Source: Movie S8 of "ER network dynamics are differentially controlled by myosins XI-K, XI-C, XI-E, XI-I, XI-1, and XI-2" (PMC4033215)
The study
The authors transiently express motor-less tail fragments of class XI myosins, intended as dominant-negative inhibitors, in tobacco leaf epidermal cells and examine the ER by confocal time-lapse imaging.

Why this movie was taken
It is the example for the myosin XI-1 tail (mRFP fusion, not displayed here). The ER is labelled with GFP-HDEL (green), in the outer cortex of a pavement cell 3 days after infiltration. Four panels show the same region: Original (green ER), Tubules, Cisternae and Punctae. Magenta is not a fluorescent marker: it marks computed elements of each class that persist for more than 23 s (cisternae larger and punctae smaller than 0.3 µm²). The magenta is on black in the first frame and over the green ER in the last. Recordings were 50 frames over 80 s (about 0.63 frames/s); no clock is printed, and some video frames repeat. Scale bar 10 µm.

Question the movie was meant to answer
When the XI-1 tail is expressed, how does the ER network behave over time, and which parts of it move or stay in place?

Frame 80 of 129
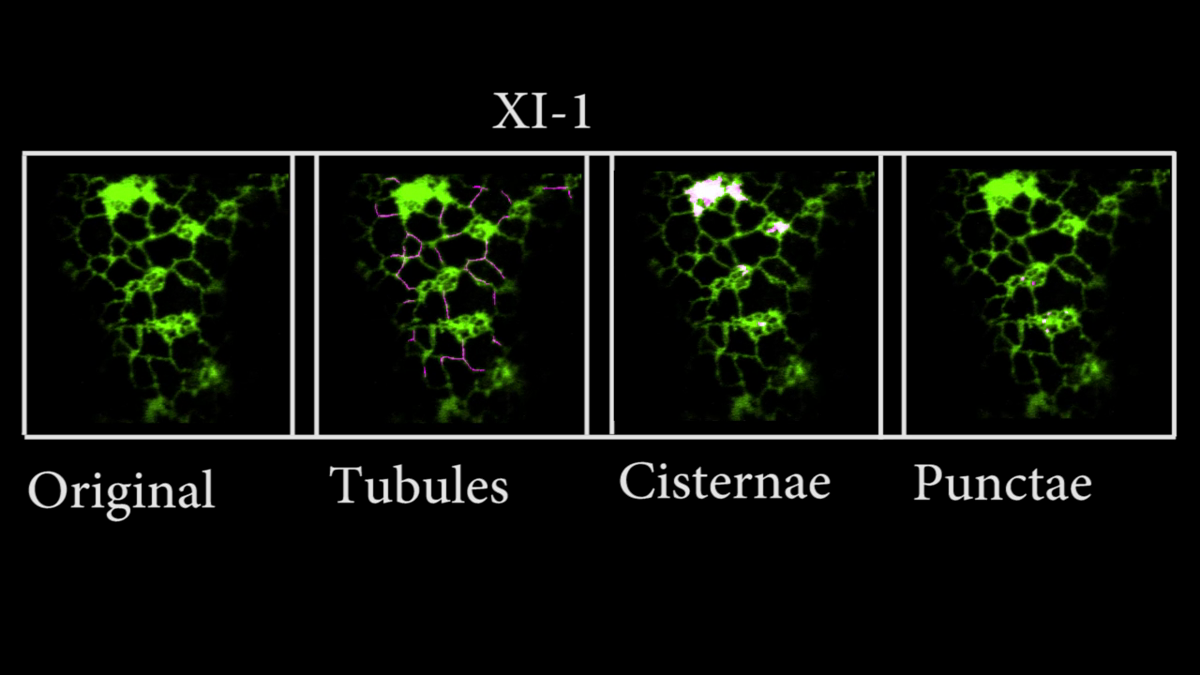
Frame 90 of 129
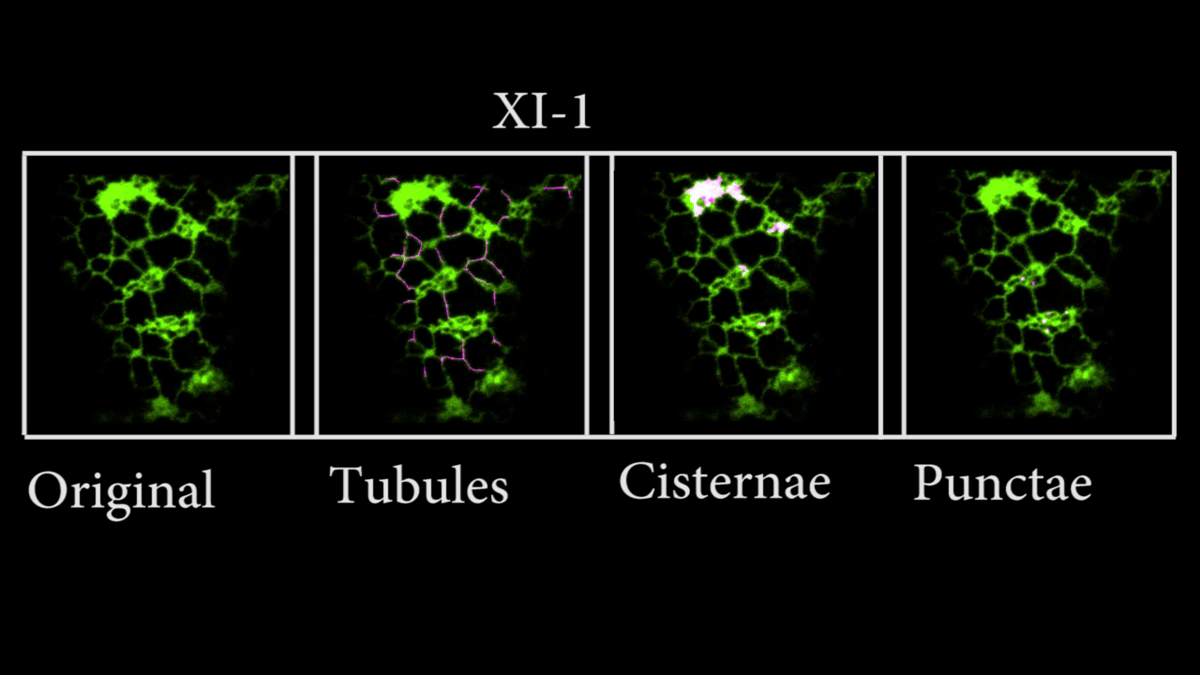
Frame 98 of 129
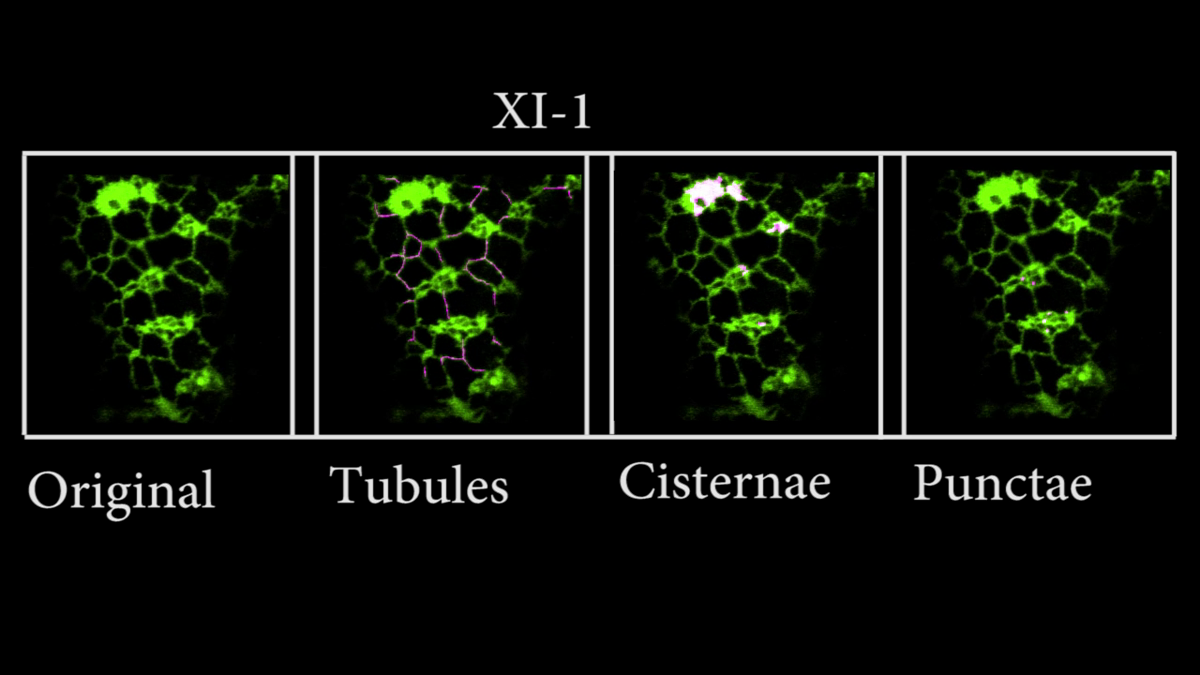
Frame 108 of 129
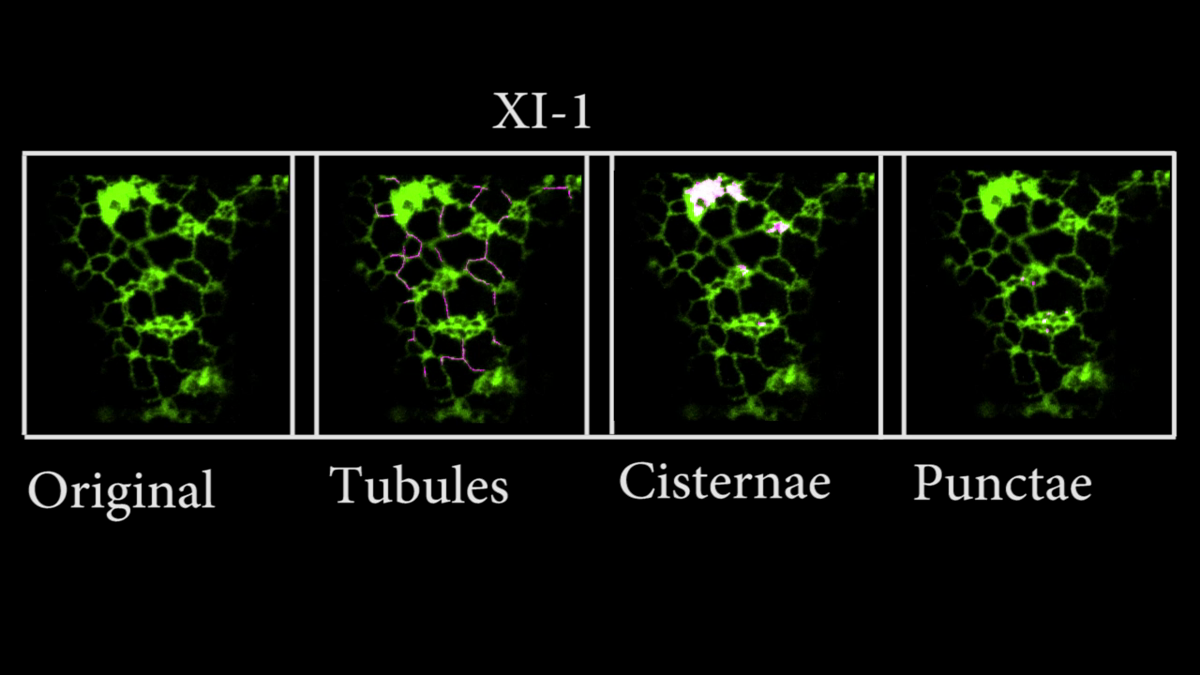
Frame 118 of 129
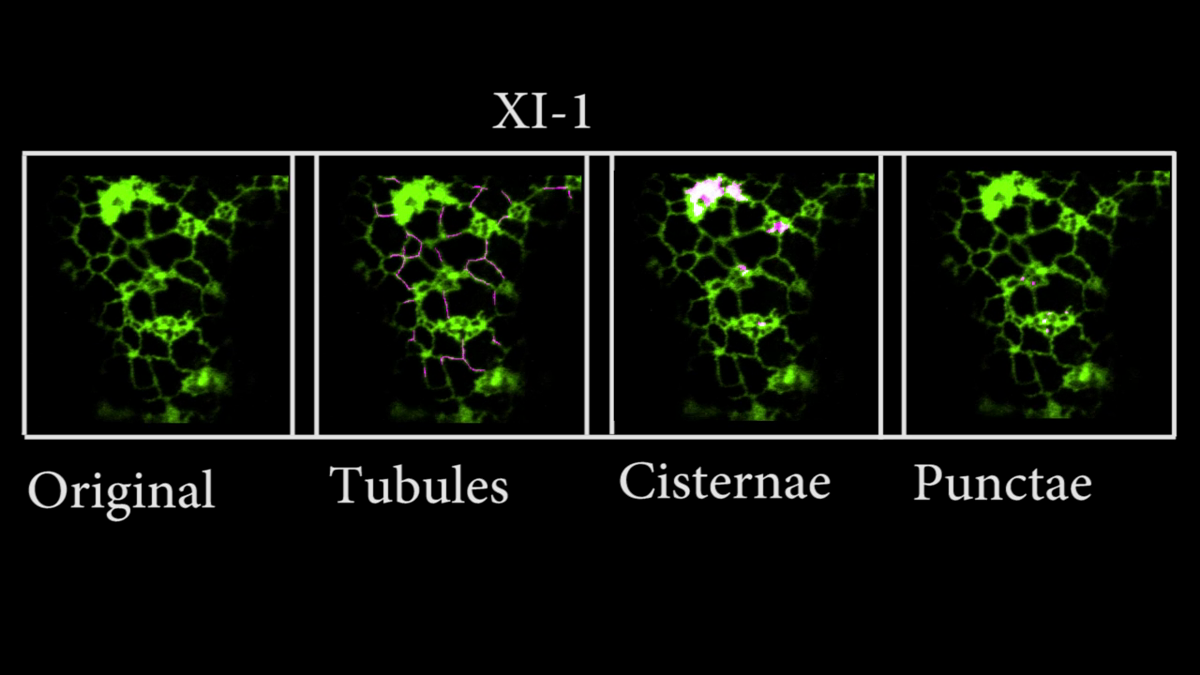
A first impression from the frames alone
Fast ER extension with a closed round end docks as a second strand despite XI-1 tail expression. Seen: a stub on the lower patch becomes a pale round-ended loop by frame 102, more than 2 µm long, and by frames 106-108 it lies beside the old tubule. Most other changes take many seconds to move under a micrometre. Established: plant ER tubules can extend along actin with myosin XI. Inference: some motors escape inhibition, or another class XI myosin powers this event. The blunt looped end differs from a single tubule tip; ER may be bent round an unlabelled moving organelle or pulled at the middle of a hairpin.

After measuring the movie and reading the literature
Fast ER finger in a weakly inhibited cell
In one plant cell making a supposed motor-blocking protein, a round-ended finger of endoplasmic reticulum shot out about 2 µm in under two seconds, folded onto a neighbouring tubule and ran beside it for some seconds; its speed is ordinary, and the paper's companion movie shows that this cell has very little of the blocker.

What the movie cannot test comes first. No actin, organelle or z information exists, and only two XI-1 cells have a tail image. Motor, track and cargo are therefore untested.

What is seen is one real event in one cell. A perforated ER patch beside an open polygon puts out a stub; one source image later a pale, blunt finger 2.4-2.5 µm long stands in space that was black for at least nine images. Each source image is shown twice and there is no drift, so the tip moved at 1.2 µm/s or more. The finger is about twice as wide as neighbouring tubules. A closed loop is not resolved: rim dips are 8-24% in four rows, and no enclosed hole is found in the finger at frame 102. The finger then bends, its head meets a spur on the old tubule, and two strands are resolved for about 8 s before only one is. Line averaging makes a scan ghost unlikely (inference). Focus entry is unlikely but not excluded.

The speed is not surprising. A review gives normal ER tubule growth as 1-1.5 µm/s, and the paper's averages show movement under XI-1 tail reduced by more than half, not stopped. The useful finding is that Movie S9 'Movie 1' is this cell (r = 0.999) and that its tail signal is nearly absent, mean 3 against 49 in the second cell. Motors escaping inhibition would fit. The only dose comparison, one cell against one, goes the other way: the tail-rich cell is more mobile (0.319 against 0.235), and the authors report concentration independence. The first reader's motor inference is thus plausible and only partly supported.

Repeats: none of the 39 large fast events viewed in four other movies is a clear docking round-ended finger, and a fifth movie had no such event. Many of those hits are out of focus, so rate differences between single cells are not used. A second, smaller stalk with a round head appears at frame 114 of the main movie and is gone in the next source image. It weakly favours a small body inside the head. Golgi in moving ER cavities are known, but nothing was labelled here.

The source figures opened (1, 2, 4, 5, 7, S1, S2, S4) do not show the event; persistency maps leave brief events out by design. Beyond the review, only the shape and docking of one event are new. Verdict: a new case of known ER behaviour. Golgi and mitochondrial markers with fast z-stacks and latrunculin would settle it.

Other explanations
1. Strand drifting into focus (about 10%). For: one plane only. Against: black interior before, sharp at first sight, continuous with the stub, then bends laterally. Not excluded without z.
2. Ghost of one swinging tubule (about 3%). Against: 4x LINE averaging; with about 256 lines in 1.6 s a line takes about 6 ms, so limbs 0.5 µm apart need about 80 µm/s (inference); the triangle at 104 and strands at 108-116 remain.
3. Flattened finger rather than hairpin (about 40%, shape only). For: shallow dips, no enclosed hole at 102. Against: eye at 106, two strands later; but one tubule laid beside the old one would also give two strands.
4. Microtubule-linked or myosin-independent growth (about 10%). For: tubule extension persists in latrunculin and in myosin XI triple mutants. Against: microtubule-linked extension is called slow.
5. Passive spring-out from the perforated patch (about 10%). For: it leaves a patch end. Against: patch signal did not fall (184.0k at 102, 187.1k at 104), but the patch is partly saturated.

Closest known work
Nearest: PMC5216105 (opened, passages). Same: tubule growth at 1-1.5 µm/s, residual extension in myosin XI triple mutants, ring closure as an ER event that XI-K/XI-1 tail inhibits. Differs: no blunt finger folding onto a spur in the passages read. Left as new: the shape and docking sequence of one event only.
PMC7322076 (opened, passages): Golgi stacks in ER-network cavities that stay together while moving with streaming. Same: a moving small ER eye. Differs: labelled Golgi, no myosin tail, no 2 µm finger.
PMC10726010 (opened, passages): ER moves with and cages plastids. Differs: plastid scale.
PMC7094074 (search opening only): remodelling largely abolished without actomyosin.
PMC4033215 (source, opened).

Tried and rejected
Repeated or spliced frames: rejected, steady two-frame cadence. Drift: zero step shift. Overlay artefact: event is in the Original panel, the Punctae panel and S9. Detector of new ER far from previous ER: finds the known event as its largest, after a first version was swamped by fringe noise. Limits found on checking: many S2 and several S1 hits, and 3 of 5 in the main movie, are hazy or edge structures; it slightly over-counts source images in some movies; mesh size affects it. The apparent five-fold difference from control (1.26 against 6.21 per 100 µm², n = 1 cell each) is therefore not used as evidence for the tail. Two tests that came out against a simple story: XI-K and XI-E cells have fewer events than this cell (0.32, 0.21), but the tail-rich XI-1 cell has more (1.64). Ring shift along a tubule in S9 cell 2, frames 17-21: suggestive only. Membrane bookkeeping inconclusive, saturated.

